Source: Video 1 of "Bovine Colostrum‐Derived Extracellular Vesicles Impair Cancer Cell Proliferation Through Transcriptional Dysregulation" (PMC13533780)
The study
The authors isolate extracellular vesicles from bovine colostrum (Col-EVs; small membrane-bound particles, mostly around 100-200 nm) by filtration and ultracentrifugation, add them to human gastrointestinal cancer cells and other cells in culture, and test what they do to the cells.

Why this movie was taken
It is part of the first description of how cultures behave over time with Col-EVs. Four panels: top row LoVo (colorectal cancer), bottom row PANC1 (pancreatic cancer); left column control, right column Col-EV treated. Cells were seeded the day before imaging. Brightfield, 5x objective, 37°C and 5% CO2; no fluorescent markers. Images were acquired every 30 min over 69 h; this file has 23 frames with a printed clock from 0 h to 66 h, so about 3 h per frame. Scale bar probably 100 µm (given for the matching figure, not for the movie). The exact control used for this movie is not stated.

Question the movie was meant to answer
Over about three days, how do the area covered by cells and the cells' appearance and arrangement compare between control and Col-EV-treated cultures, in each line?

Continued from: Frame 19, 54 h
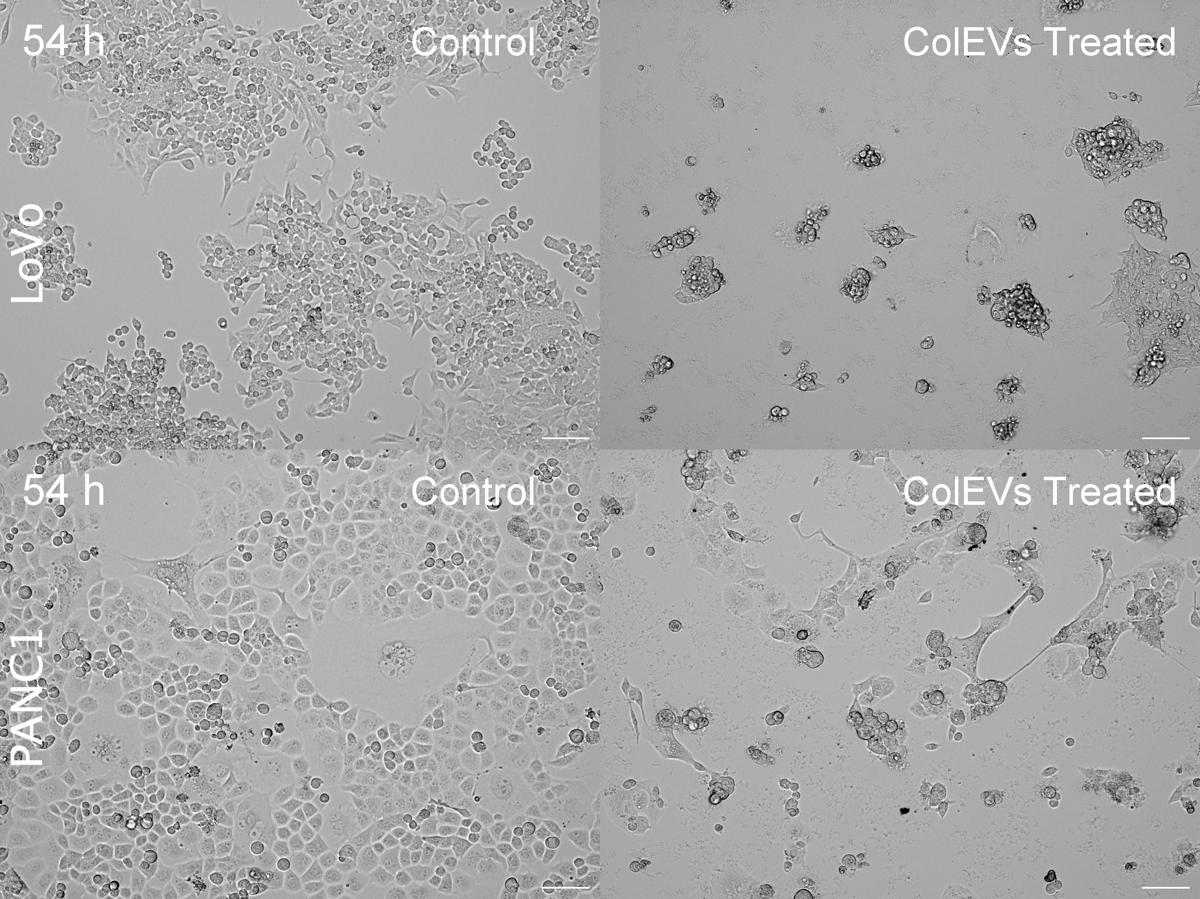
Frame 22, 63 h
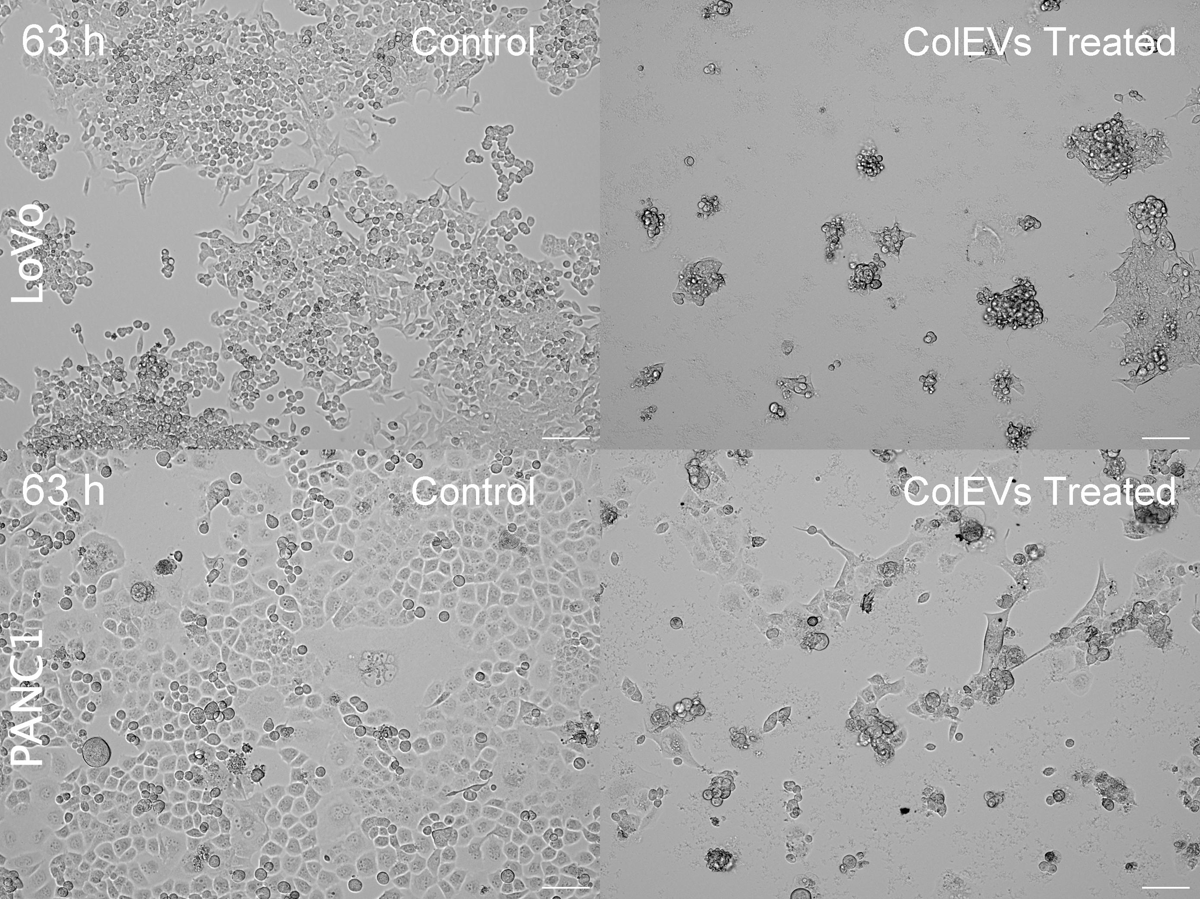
The controls keep filling and crowding, while treated cells again shorten their links and gather. Thin, elongated cells now nearly bridge the control LoVo gap, and the lower island heaps more densely, so piling also occurs untreated once cells are crowded. Control PANC1 cobblestone encroaches on remaining spaces. The giant cell that contracted at 54 h is probably the dark ball seen in its place by 57 h. At 60 h a granular ball there carries a huge clear blister about 65 µm across, which suggests lytic death, and by 63 h two dark or vacuolated bodies lie there. Another flat giant rounds into a large smooth sphere by 63 h; polyploid mitosis, detachment or early death could explain that.

In treated LoVo, a row of rounded cells compacts and shifts, and three neighbouring knots draw close. One rounded cell or pair becomes a small cluster, through division or fragmentation. The largest sheet keeps its pointed grip.

In treated PANC1, the taut strand shortens between 57 and 60 h into a broad block, and the round cell at its far end is drawn about 45 µm with it while still attached. This fits contractile tension, although frames 3 h apart cannot separate recoil from slow retraction. The blister on the nearby granular cell enlarges. A dark clump appears abruptly on bare substrate, probably settling from suspension.

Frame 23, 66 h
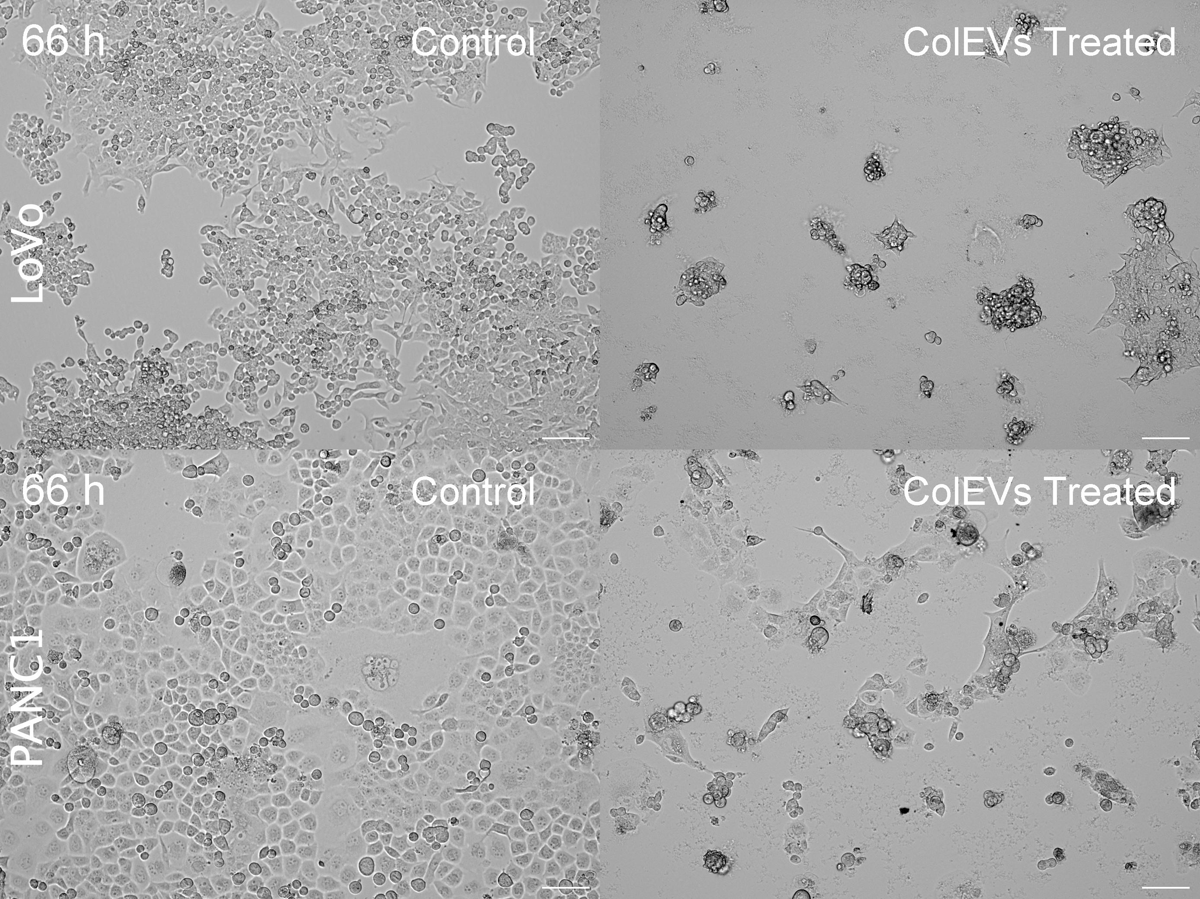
The cultures end the movie with the same split: controls convert growth into cover, while treated cells reshape existing contacts around bare substrate. Control LoVo heaps thicken and elongated cells occupy their margins, though the gap is still not fully closed. Control PANC1 cobblestone encroaches further.

Control giant cells diverge. One dark body is condensed against a huge clear blister, probably lytic death, so blistering is not treatment-specific. The smooth sphere becomes a paler oval with internal structure, either respreading or swelling. A similar vacuolated ball vanishes from one site and appears about 300 µm away, probably having drifted loose.

In treated LoVo, a row of rounded cells swings toward its neighbouring knot, with only a faint contact. A nearby star-shaped group keeps pointed feet, and the upper mound still has flat, pointed edges, while other knots stay round. In treated PANC1, the broad block stays tied to the cell above it, while the taut side strand of its clump becomes shorter, thicker and curved. Compaction therefore remains dynamic and partly reversible, favouring altered adhesion and tension over death alone; lower proliferation probably contributes, but unequal starts limit comparison of final cover.

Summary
Adherent cancer cells colonise a dish by gripping it, crawling, dividing and respreading, while cell–cell contacts and actomyosin tension pull them together. In the controls, growth and spreading won. LoVo islands filled out by 18 h, fused by 36–45 h and heaped increasingly from about 42 h where crowded. PANC1 built cobblestone groups by 18 h, covered about 80% of the field by 54 h and was near confluence at 66 h. In the treated cultures, reorganisation began within 3–9 h. Many small LoVo groups contracted into knots and the middle large island heaped into a mound by 6–9 h. The upper island flattened, then heaped from about 21 h, and the largest sheet stayed flat with pointed edges. PANC1 gathered into clumps linked by taut strands that shortened and re-formed until 66 h. From about 18–27 h a fine, speckled deposit built up on the bare substrate of both treated cultures. Respreading, and one LoVo cell that crawled from the largest sheet to the mound at 39–48 h, show that some treated cells stayed viable and motile, although others turned granular or blistered. Altered adhesion and tension probably explain the early change. Lower net growth, through less division, more loss or both, probably explains the later gap in cover.

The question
Partly answered. The divergence in covered area is clear in both lines. Control LoVo rises from about 20% of the field at 0 h to about 80% at 66 h, and control PANC1 from about 40% to about 90%. Treated LoVo starts near 25%, dips to just under 20% by about 24 h and ends close to its start, while treated PANC1 changes little; the deposit makes late treated values upper estimates. Appearance also differs: controls form spreading islands or cobblestone, treated LoVo forms knots and mounds beside a few flat sheets, and treated PANC1 forms clumps and strands. The cause remains open. Starts were unequal, each condition has one field, the control is unspecified, and brightfield cannot separate reduced division, death, detachment and compaction.

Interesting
1. Treated LoVo groups split into two states, and size alone does not decide which. Of three large islands, one heaps by 6–9 h, one flattens and then heaps, and one stays flat; among small groups, most compact but a few stay spread. Uneven vesicle coating or prior attachment could set the balance between cohesion and grip. The pattern is fairly certain, the cause is not. Test it with E-cadherin and paxillin staining on micropatterned islands, comparing vesicle-precoated dishes with pretreated cells.

2. Fine specks accumulate on the bare substrate of treated cultures, rising about tenfold in LoVo by 45 h while the control gaps stay nearly clean. They could be aggregated vesicles, co-purified casein, which tends to accompany colostrum vesicles (PMC13131384), or cell debris. The deposit is certain, its nature is not. Test it with labelled vesicles, casein staining and vesicle-only dishes, and ask whether the deposit alone alters spreading.

3. Control PANC1 giant cells, thinly spread for many hours, round abruptly at 54–63 h, and a huge clear blister appears at one such site by 60 h. A treated cell blisters too, from 54 h. Crowding, failed polyploid mitosis or lytic death could explain this. The rounding is clear, the fate uncertain. Test it with H2B-fluorescent tracking plus caspase and membrane-permeability dyes across densities.

